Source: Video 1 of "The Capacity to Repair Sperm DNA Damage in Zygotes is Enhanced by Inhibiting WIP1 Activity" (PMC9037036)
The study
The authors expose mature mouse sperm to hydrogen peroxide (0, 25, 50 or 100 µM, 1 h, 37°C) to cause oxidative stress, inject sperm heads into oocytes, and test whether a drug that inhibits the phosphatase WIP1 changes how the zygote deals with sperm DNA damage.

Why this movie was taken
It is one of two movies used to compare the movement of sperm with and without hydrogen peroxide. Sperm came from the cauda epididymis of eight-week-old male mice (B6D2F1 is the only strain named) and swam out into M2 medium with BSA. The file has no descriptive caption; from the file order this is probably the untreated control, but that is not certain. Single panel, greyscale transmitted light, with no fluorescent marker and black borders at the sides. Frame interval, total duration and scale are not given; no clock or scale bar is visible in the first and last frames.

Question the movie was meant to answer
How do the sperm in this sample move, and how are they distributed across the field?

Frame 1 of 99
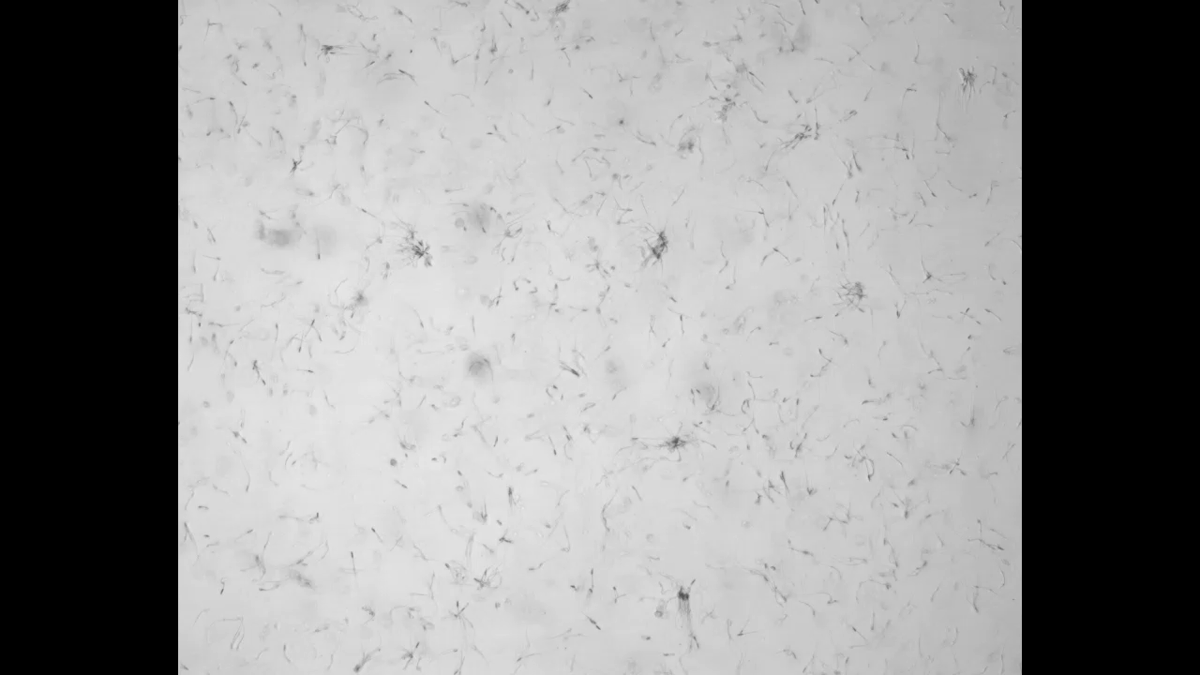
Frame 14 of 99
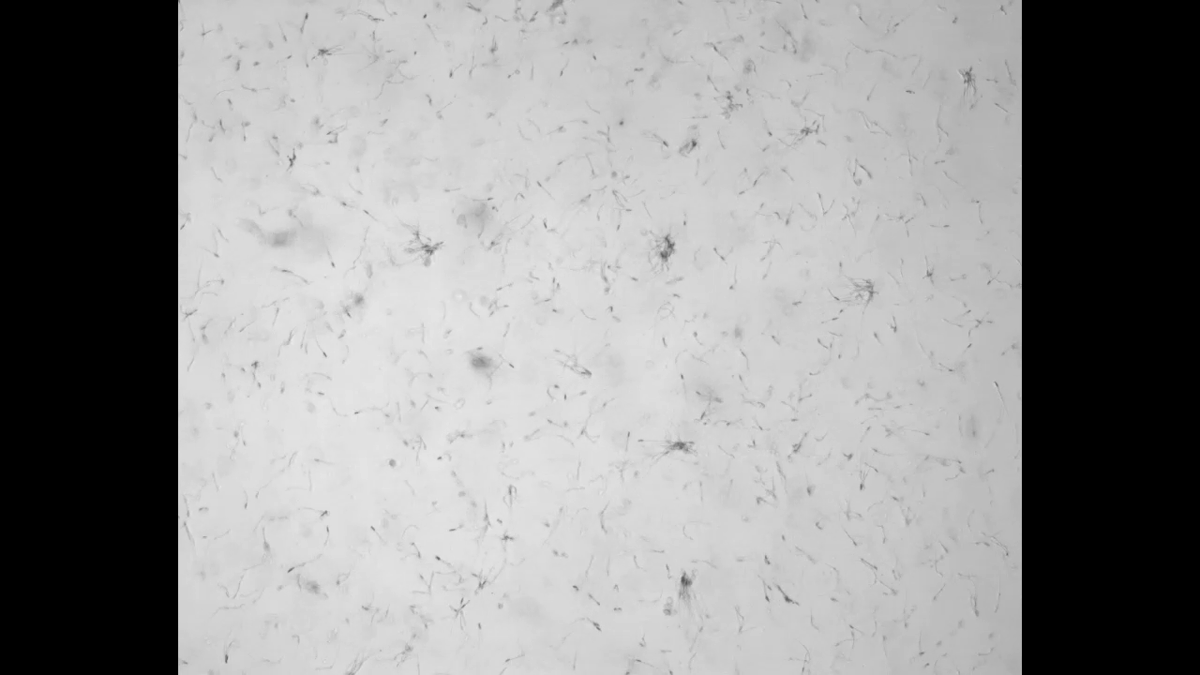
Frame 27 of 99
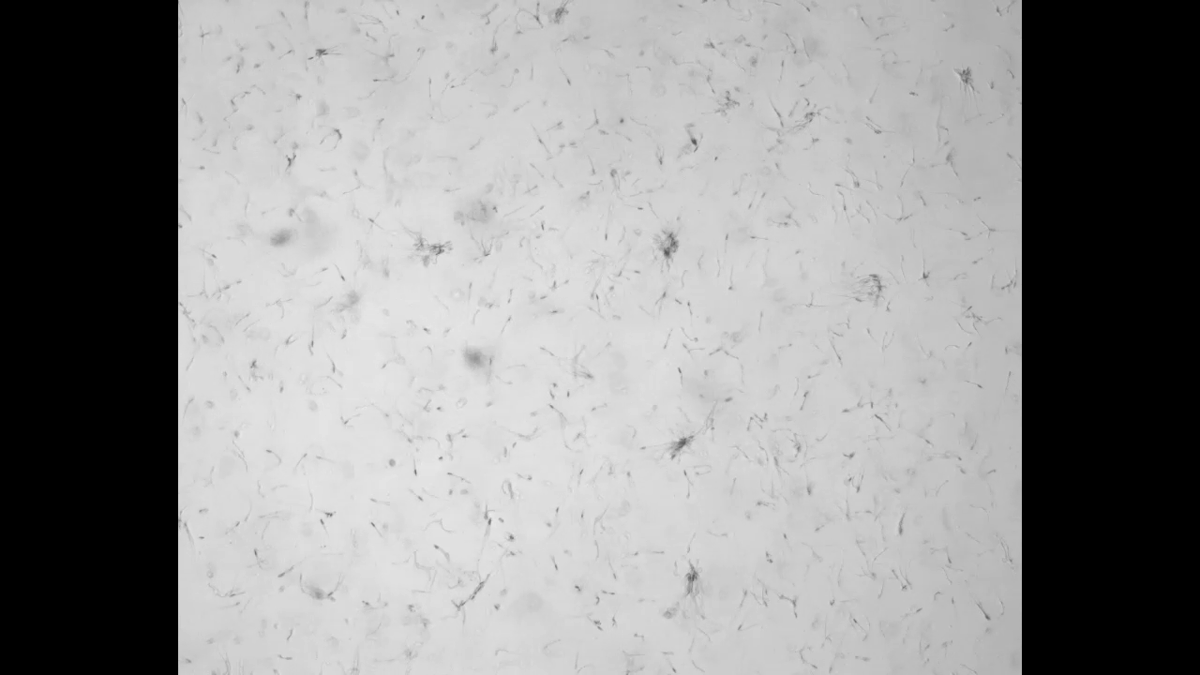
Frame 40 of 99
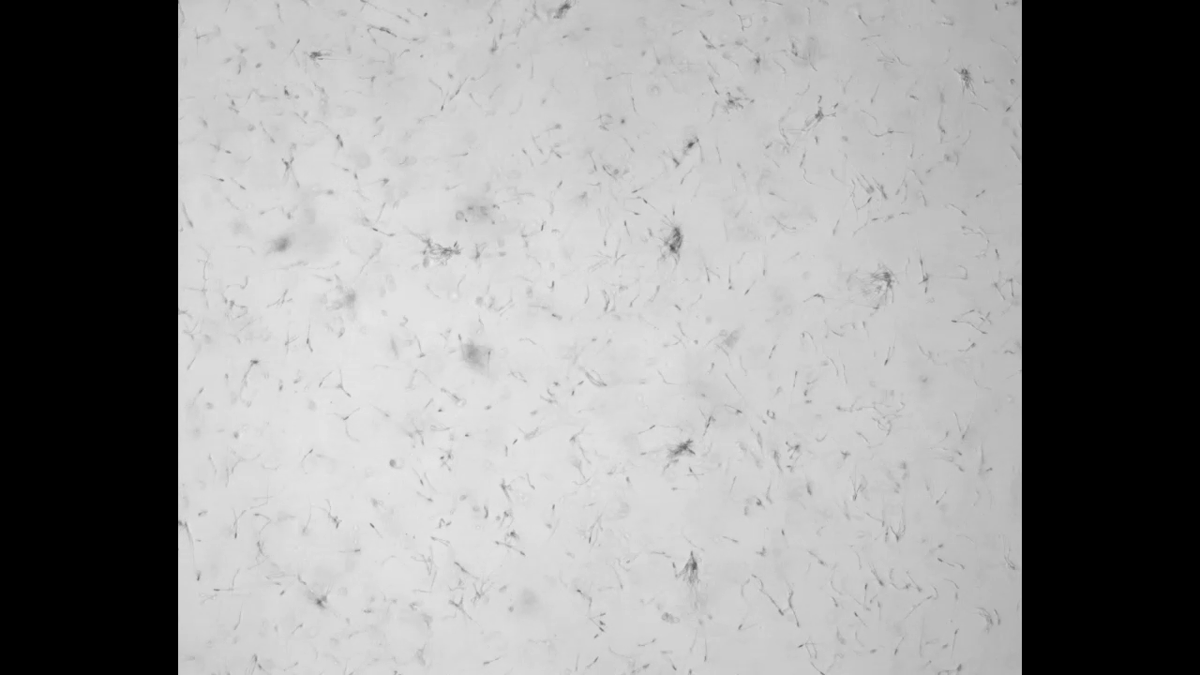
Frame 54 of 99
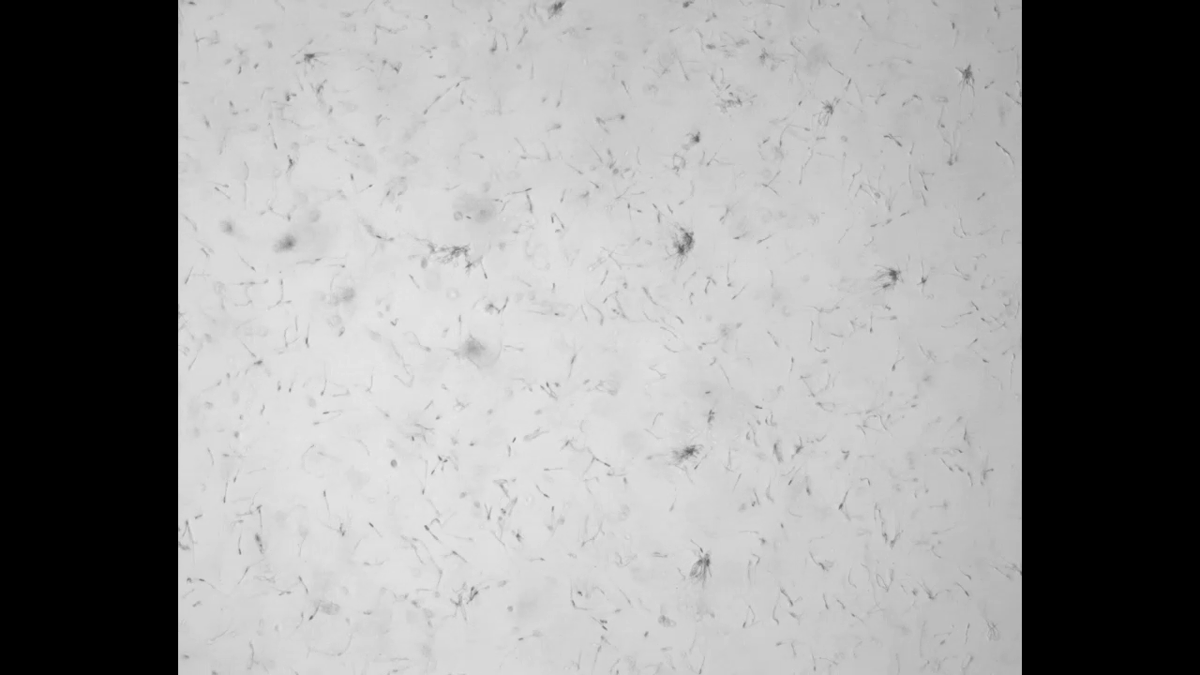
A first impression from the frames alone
A small sperm bundle appears to creep as slowly as the large agglutinates. Seen: a short elongated group, apparently only a few sperm, can be followed in most close-ups. It shifts steadily right by about 7% of the field width, first slightly down and then slightly up, and often has a dark end leading and strands behind. The notes do not describe it. Single sperm relocate within a couple of frames, so joining a few cells seems to cost nearly all the speed, and the cost seems not to grow with cluster size. Inference: thrust is lost as soon as members interfere with one another, or the bundle includes dead or poorly beating cells being towed. Identity across frames is probable, not certain, because swimmers cross it.

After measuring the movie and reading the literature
Small sperm bundle is not unusually slow
One bundle of a few joined mouse sperm does move slowly and steadily across the field, but single sperm measured over the same steps mostly travel no further, so nothing here shows that joining up costs nearly all the speed.

Limits first. This is one bundle in one movie; which members beat cannot be seen, and tracking single sperm in such a crowd is imperfect: shuffled images give about half as many tracks as real ones.

Mouse sperm released from the epididymis often stick together. The first reader saw a small bundle creep at the pace of the large clumps and, believing that single sperm move away within a couple of frames, proposed that joining even a few cells costs nearly all the speed.

The bundle is genuine. Among 56 distinct images, a few heads lead and tails trail, and the tip crosses 8-9% of the field to the right, first down and then up. A head lies at its tip in 50 of 56 images. Fluid does not carry it: a stuck neighbour stays in place, the field shifts about 2 px, and other groups go in other directions.

The comparison with single sperm fails. The bundle advances 1.2-1.4 px per distinct image. Of 121 moving isolated tracks, 105 are slower and none is twice as fast. A displacement histogram, which needs no linking, agrees: half of sperm move within about 12 px in twelve steps, where the bundle moves about 16. Synthetic swimmers were recovered up to 6 px per step, so smooth fast singles would have been found. Against this, by eye one single makes about 1.8 px per step, and among 12 random heads one makes about 1.9 and one perhaps 3-4 for five steps. A cost against the best swimmers therefore remains possible; a near-total cost for a typical one does not.

On clump size, the bundle matches 3 of 7 large aggregates and outpaces 4. Nine groups show no relation of speed with size or with a crude measure of alignment, too few to conclude from. In the second movie almost no sperm move and both aggregates stay put, which fits members driving the groups but does not prove it.

The source paper plots aggregation and motility in Fig. S1; its main figures concern DNA damage and embryos, and I found no group speeds. The biology is already published: in the house mouse uterus, 3 linked groups were neither faster nor slower than singles (PMC11584178), and in vitro groups were about 25% slower (PMC1764683). In Peromyscus, alignment decides the outcome (PMC4123693). What remains is one ordinary example.

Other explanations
1) Near-total loss of thrust once a few sperm join (first reader): none of 121 moving isolated tracks is twice as fast as the bundle; for, one possible fast single in 12 followed by eye; about 4%. 2) A modest to moderate cost against good free swimmers: compatible with singles at 1.8-1.9 px/step and with the published 25% in house mouse; about 30%, overlapping with the main account. 3) Dead or weak members being towed: untestable here, not needed; about 5%. 4) Different sperm occupying the place in turn: tip nearly continuous, but links break at steps 28-31 and crossings blur frames 36-56; about 5%. 5) Fluid drift: stuck neighbours do not move and groups go in different directions; about 2%.

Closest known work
Nearest: PMC11584178 (opened, passages): Mus musculus (C57BL/6) sperm in the uterus, 3 linked groups neither faster nor slower than 181 singles. Same species and conclusion; differs in being in vivo. PMC1764683 (opened, passages): house mouse groups of 3-30 in vitro, slower than singles (112 against 149 µm/s, about 25%); same setting, modest cost. PMC4123693 (opened, passages): Peromyscus, small aligned groups gain straight-line velocity, star-shaped ones lose it; different genus. PMC8471468 (opening of abstract only): hook shape and aggregation in Peromyscus. Left as new: nothing beyond one more example.

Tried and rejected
Linking without velocity depended too much on the gate. Some fast 'single' tracks were cluster members (pictures), so I repeated the measure more than 35 px from clusters. In the eight verified tracks shown, at least one sits on a small clump and others wobble in place, so track numbers are approximate. Following 12 random heads by eye settled few. Size and polarity against speed gave nothing. Head-by-head counts and beat analysis could not be made at this resolution; absolute speeds cannot be given because frame interval and scale are missing.

